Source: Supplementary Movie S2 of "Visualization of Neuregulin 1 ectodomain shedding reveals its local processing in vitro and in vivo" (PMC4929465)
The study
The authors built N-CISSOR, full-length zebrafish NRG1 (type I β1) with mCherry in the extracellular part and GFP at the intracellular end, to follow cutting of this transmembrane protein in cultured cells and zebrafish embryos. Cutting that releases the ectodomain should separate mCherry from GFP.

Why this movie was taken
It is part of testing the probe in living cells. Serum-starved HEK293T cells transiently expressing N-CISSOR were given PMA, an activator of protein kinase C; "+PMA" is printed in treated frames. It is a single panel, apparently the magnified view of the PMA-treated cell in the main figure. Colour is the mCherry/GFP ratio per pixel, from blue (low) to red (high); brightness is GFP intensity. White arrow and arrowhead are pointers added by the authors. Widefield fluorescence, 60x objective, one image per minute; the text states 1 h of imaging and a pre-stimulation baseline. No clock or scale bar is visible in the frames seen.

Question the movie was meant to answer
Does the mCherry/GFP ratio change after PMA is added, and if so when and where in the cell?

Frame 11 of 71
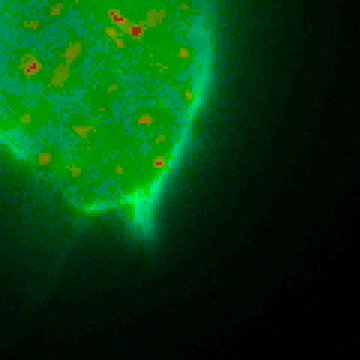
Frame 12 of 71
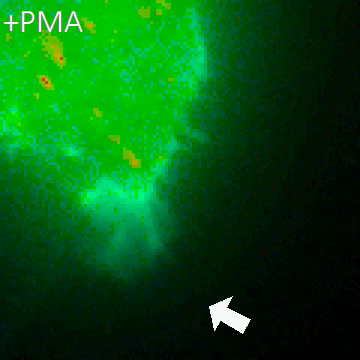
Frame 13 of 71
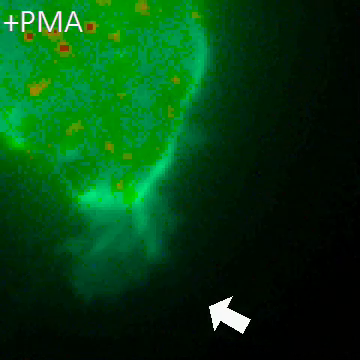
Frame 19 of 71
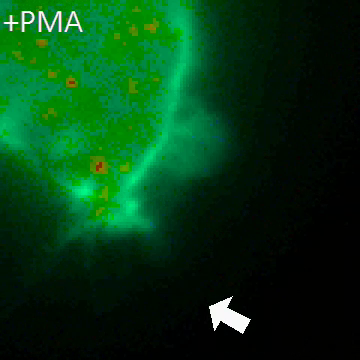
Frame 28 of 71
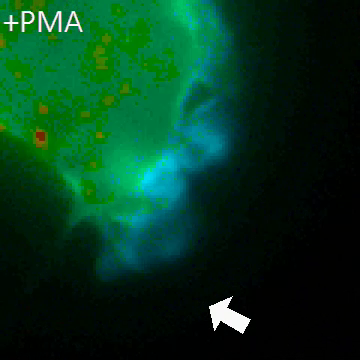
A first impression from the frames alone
Ruffling precedes NRG1 ectodomain loss by several minutes, and the loss then appears first inside the ruffles. Seen: sheets extend in the first PMA frame (12) and by 17-19 while keeping the baseline rim's mCherry/GFP. Lower values appear at the side sheet's outer edge around frame 23 and fill both ruffling regions by frame 28. Known: PKC activation can drive both Rac-dependent actin assembly and metalloprotease shedding. Inference: the two outputs have different delays. Ruffles may collect mature protease, substrate or stubs, rather than the whole surface being cut evenly. The notes report that the companion GM6001 cell ruffles without losing ratio, so ruffling alone does not create the signal. Whether shedding needs ruffles is untested here. One cell, and the stepped ratio scale could hide a small early fall.

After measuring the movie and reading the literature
Cell edge ruffles before its NRG1 is cut
In the one cell followed closely, PMA raised thin membrane sheets within about two minutes, but the sensor signal for NRG1 cutting fell clearly in those sheets only about ten minutes later, earlier and more steeply than on a smooth edge; whether the rest of the cell starts later could not be settled.

What cannot be settled comes first. No movie or figure blocks Rac, images ADAM17 or gives raw channels, so any causal link from ruffles to cutting is untested. My test of whether loss starts in ruffles before the cell body did not decide: body boxes give onsets from frame 13 to 22.5 depending on position.

What is seen concerns one cell with large ruffles. By the first or second frame after PMA (12-13) membrane fans out from the lower corner, and by frame 18 a second sheet leaves the free side. Both sheets keep the colour of the resting edge, about level 2 of eight, for several minutes. The side sheet then drops from 1.92 at frame 22 to 1.14 at frame 26, and the corner follows. So two of two measured sheets formed before a clear loss. A colour step can hide loss of up to a third, the corner fit starts at frame 19, and the paper's whole-cell means begin to fall within about five minutes. A lag of at least five minutes is likely; ten is less sure.

The smooth lower-left rim of the same cell fell later, crossing level 1.5 at frame 41 against 24-26 for the sheets, with a fitted onset near frame 28. That favours local loss. In the second cleavable field, however, only one of two small protrusions led the body, by two to four minutes; the other tracked it, and the whole surface fell with little ruffling. Large ruffles are not required.

Controls show the deep drop needs cutting: the GM6001 and mutant cells ruffle, yet almost none of their protrusion pixels reach the low levels. But they also show that thin sheets read low by nature. Mutant protrusions sit below their body before PMA and fall a further 0.6 level as sheets spread; GM6001 sheets dip 0.9 level and recover. Internal mCherry-only dots in the paper's confocal images would keep the thick body's ratio high. Part of the ruffle-first look is therefore optical.

The source paper already reports preferential shedding in ruffling protrusions and suggests Rac-driven ADAM17 relocation; Figure 2b' prints the delay without comment. In HEK293 cells surface ADAM17 rises within five minutes of PMA (PMC5059621), so arrival of protease at the surface alone explains a lag poorly; a slower activating step is inference. What is left is regional timing in one cell, only partly repeated. I score it low.

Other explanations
1. Faster protease action in ruffles (the authors' reading). For: smooth rim lag in 1 cell; S3 tip lead of 2-4 min. Against: the S3 lower ruffle tracks the body (2.70 against 2.56 at f20, 2.14 against 2.17 at f22, 2.07 against 1.99 at f24); no protease or Rac data. Contributes: about 45%; sole cause: about 15%.
2. Uniform surface cutting, masked in body and rim by internal mCherry and out-of-focus haze. For: mutant offset; S3 left falls over its whole surface, rim and interior together, from about level 3 to below about 1 by f34 with little ruffling; confocal mCherry dots. Against: rim and sheet of the main cell started at the same level yet separated. Sole cause: about 30%.
3. The delay is made by colour binning or by slow accumulation. For: a level-2 sheet can lose up to about a third of its ratio unseen; whole-cell means in the paper begin falling within roughly 0-5 min (Figs 2d, 3d, S4c); one body box fits onset at f13; corner fit is f19, not f23. Against: the fall is steep once seen. A lag of at least 5 min in the sheets: about 75%; a full 10 min: about 45%.
4. Focus, motion, dimness or bleaching. For: f12 blur; early dips also in GM6001 and mutant cells. Against: equally dim sheets read level 2 at f13-19; 3 of 3 controls never reach blue. For the deep drop: under 5%.
5. Older sheets have simply been cut for longer. For: the two oldest fell first. Against: the upper-right sheet formed about f24 and fell within minutes. Not testable with one cell.

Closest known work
Nearest: PMC4929465 (source; opened). Same cell, same preferential loss in ruffles, same Rac/ADAM17 explanation. Left as new: only regional timing (sheets before a clear drop; a smooth rim later still) in one cell, and the nonproteolytic dip in control sheets.
PMC5059621 (opened): PMA raises mature surface ADAM17 in HEK293 cells in less than 5 minutes, then slow decline. Same stimulus and cell family; whole-population flow cytometry, no ruffles or NRG1. It makes slow surface arrival a poor sole cause of a lag.
Not opened, abstracts only: PMC3046143 (PKC-alpha and -delta in HB-EGF shedding); PMC5120278 (intracellular-domain changes make NRG1 more protease-sensitive); PMC3288050 (PMA, PKC-epsilon, Rac1 and ruffles, no shedding).
No paper found that times ruffling against shedding in one cell, in openly licensed titles and abstracts only.

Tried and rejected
Shape-based ruffle masks failed on the S1 PMA cell; replaced by hand zones with a local-sharpness test. The sharpness test found too few pixels on the S3 left tip; boxes were used.
Withdrawn: body onset coinciding with the ruffle drop (a check box could include ruffle pixels; clean boxes disagree). Also withdrawn: body flat between f16 and f22 as proof of a lag.
Not used: corner "drop at f14", which reflects haze pixels in the baseline; side-sheet bent-line fit, distorted by the colour floor. The GM6001 and mutant early dips in a larger area are not seen as a sustained fall in centre boxes.
S1 top-left sheets were too blurred to measure; by eye they stay green to about f33, which speaks against all ruffles dropping together. Literature searches for ruffle-localised sheddase imaging or CD44/Rac found no direct match.

